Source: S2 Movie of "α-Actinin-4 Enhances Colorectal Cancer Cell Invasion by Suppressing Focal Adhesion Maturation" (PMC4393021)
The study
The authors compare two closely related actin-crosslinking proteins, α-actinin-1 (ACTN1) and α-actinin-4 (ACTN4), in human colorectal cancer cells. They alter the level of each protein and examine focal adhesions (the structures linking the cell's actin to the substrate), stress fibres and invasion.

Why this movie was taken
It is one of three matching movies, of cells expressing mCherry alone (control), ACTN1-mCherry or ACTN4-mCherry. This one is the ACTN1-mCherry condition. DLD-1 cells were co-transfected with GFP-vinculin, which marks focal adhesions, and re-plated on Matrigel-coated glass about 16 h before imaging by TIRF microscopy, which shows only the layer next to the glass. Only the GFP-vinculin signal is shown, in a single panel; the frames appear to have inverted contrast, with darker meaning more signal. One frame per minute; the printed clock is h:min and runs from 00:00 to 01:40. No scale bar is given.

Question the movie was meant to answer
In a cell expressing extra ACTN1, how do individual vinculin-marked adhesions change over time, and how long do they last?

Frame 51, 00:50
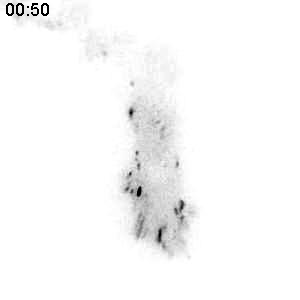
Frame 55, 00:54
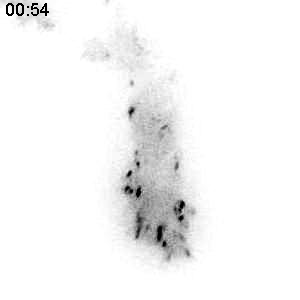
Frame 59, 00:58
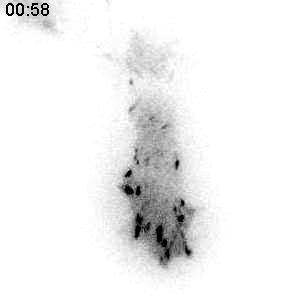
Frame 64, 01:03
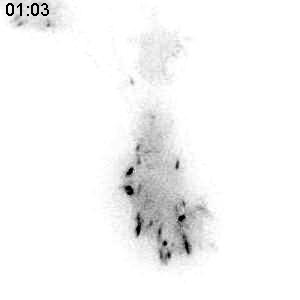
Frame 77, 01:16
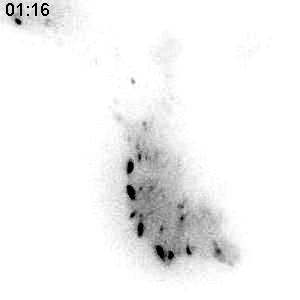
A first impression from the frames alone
Two large adhesions rotate from outward-pointing to edge-parallel while staying dense. Seen: around 00:57-01:00 the forward bulge plaque is broad and points outward across the edge, and the rear one is oblique. By 01:11-01:16 both lie steeply, close to parallel with the flank, and are larger. They stay dense throughout, over the same period in which the cell opens its far-side front. Established: adhesions tend to elongate along the direction of pull. Inference: their change of axis may report stress shifting from bundles crossing the edge to a bundle along it, achieved by adding vinculin on one side and losing it on another rather than by replacing the adhesion. Merging of the original paired spots could explain part of the early shape change.

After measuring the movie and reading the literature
Two adhesions remodel as a bulge flattens
Two large adhesions on one cell's flank change the direction of their long axis over about twenty minutes while the bulge they sit on flattens, one by growing at one end and shrinking at the other and one largely by two spots fusing, but most other flank adhesions we measured do not follow the cell edge in this way.

Focal adhesions on a cell's flank can lie along the edge or point across it. The first reader saw two plaques on a side bulge turn from pointing outward to lying along the edge, and suggested that pull had shifted from bundles crossing the edge to one running along it. The cause cannot be tested here: these movies show only vinculin.

Both plaques (2 of 2) do change axis. The rear one moves smoothly from about 40 to about 9 degrees from vertical between frames 57 and 77, then stops, while doubling in area. Three thresholds agree and drift is too small to explain it. The front one begins as two spots that fuse at about frames 55-58, and most of its turn falls during and just after fusion. Both cores are clipped black, so constant density cannot be measured.

'Outward to edge-parallel' is confirmed for neither. The rear plaque was oblique at the start, 0 to 20 degrees off the edge depending on where the edge is measured, and ended within about 10 degrees. The front keeps an offset of about 15-20 degrees. Meanwhile the bulge flattened from about 11 to 4-5 pixels.

One-sided growth and loss is supported. Between frames 60 and 77 the rear plaque kept 9 of its 25 pixels, lost 16 at the lower end and gained 53 at the upper; the front kept 46 of 53 and added a tail. Neither rotated rigidly.

Several measurements go against a link with the edge. Frame-to-frame changes of plaque and edge are uncorrelated. Of eight flank plaques measured in this movie and the ACTN4 movie, only three stayed within 8 degrees of the edge, and only two turned with a turning edge. On this same flank, a third plaque kept its axis while its edge swung by about 30 degrees. The far-side front kept advancing after the angles stopped changing.

A similar turn occurs in one small plaque of the ACTN4 movie and, by eye only, in the control, so nothing points to ACTN1. The paper measures assembly, stability and disassembly times, not orientation, and S1 and S2 Figs concern other experiments. The nearest work describes adhesion sliding as treadmilling near retracting edges; reorientation by selective growth and loss under stretch is also known.

Verdict: ordinary remodelling, with fusion explaining most of the front plaque's turn. What remains is one growing plaque that changed axis by one-sided gain and loss. Imaging actin with photoconverted vinculin over many flank plaques would settle whether the edge matters.

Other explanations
1. Stress shifts from bundles crossing the edge to one along it (first reader). For: adhesions elongate along pull; rear plaque converges on the edge by up to 20 deg. Against: it was oblique, not outward-pointing; front keeps about 15-20 deg offset; neighbours on the same flank do not line up with the edge. Not testable with vinculin alone. About 15%.
2. Merging. For: visible in the front plaque and explains most of its turn. Against for the rear: one object, no step above 10 deg. Included in the best explanation.
3. Rigid rotation. Against: rear kept 9 of 25 px and moved 6.5 px; front kept its footprint and added a tail. Under 5%.
4. Artefact (saturation, brightness rise at frames 57-62, drift). Against: three thresholds agree, plateau after 77, small drift. About 5%.
5. Independent of the edge: each plaque grows along its own actin bundle and the match is coincidence. For: uncorrelated frame-to-frame changes and 5 of 8 flank plaques off the edge. About 15%.
6. Far-side front opening. Right tip 202 to 240 px over frames 60-78, but it reaches 259 by 90 after the angles plateau. Timing overlap only, one cell; not assigned a separate share.

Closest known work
Nearest: PMC12642665 (opened, passages; 2025 preprint): predicts that adhesion sliding is treadmilling, not movement of an intact object, and ties late adhesion behaviour to local edge retraction. Same: gain at one end and loss at the other. Differs: no axis turning in the passages read, and retraction there leads to disassembly, whereas these plaques grew.
PMC6123675 (opened, passages; 2018 model): adhesions reorient under substrate stretch by selective growth and disassembly. Differs: applied stretch, model.
PMC6639384 (opened, passages; 2019): 'pointing' and 'parallel' adhesions differ in protein dynamics. Differs: no conversion between classes in the passages read.
PMC3136503 (opened, keyword search only): no match for orientation or angle.
PMC3726642 (search opening only, not opened).
Left as new: only a single worked case, one growing plaque that changed axis by about 30 deg through one-sided gain and loss.

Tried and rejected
Edge-locking as a rule: tested on 8 flank plaques and rejected (3 of 8 within 8 deg). My earlier statement that the rear plaque was already edge-parallel at the start is narrowed: it holds for edge rows slightly above the plaque but not at its own centroid, where it was 15-20 deg off. First drift check used the wrong window, redone in a check. The 0.8 edge contour cut into the cell and was dropped. Capping or erasing plaque pixels left edge slopes unchanged at 0.4 and 0.5 but was noisy at 0.6, and wide TIRF halo is not fully removed. The orientation census is inflated by merges and angle wrap (172 and -177 deg). S1 corner ellipse tracking fragmented. The 8 plaques were hand-picked as trackable, not a full sample.

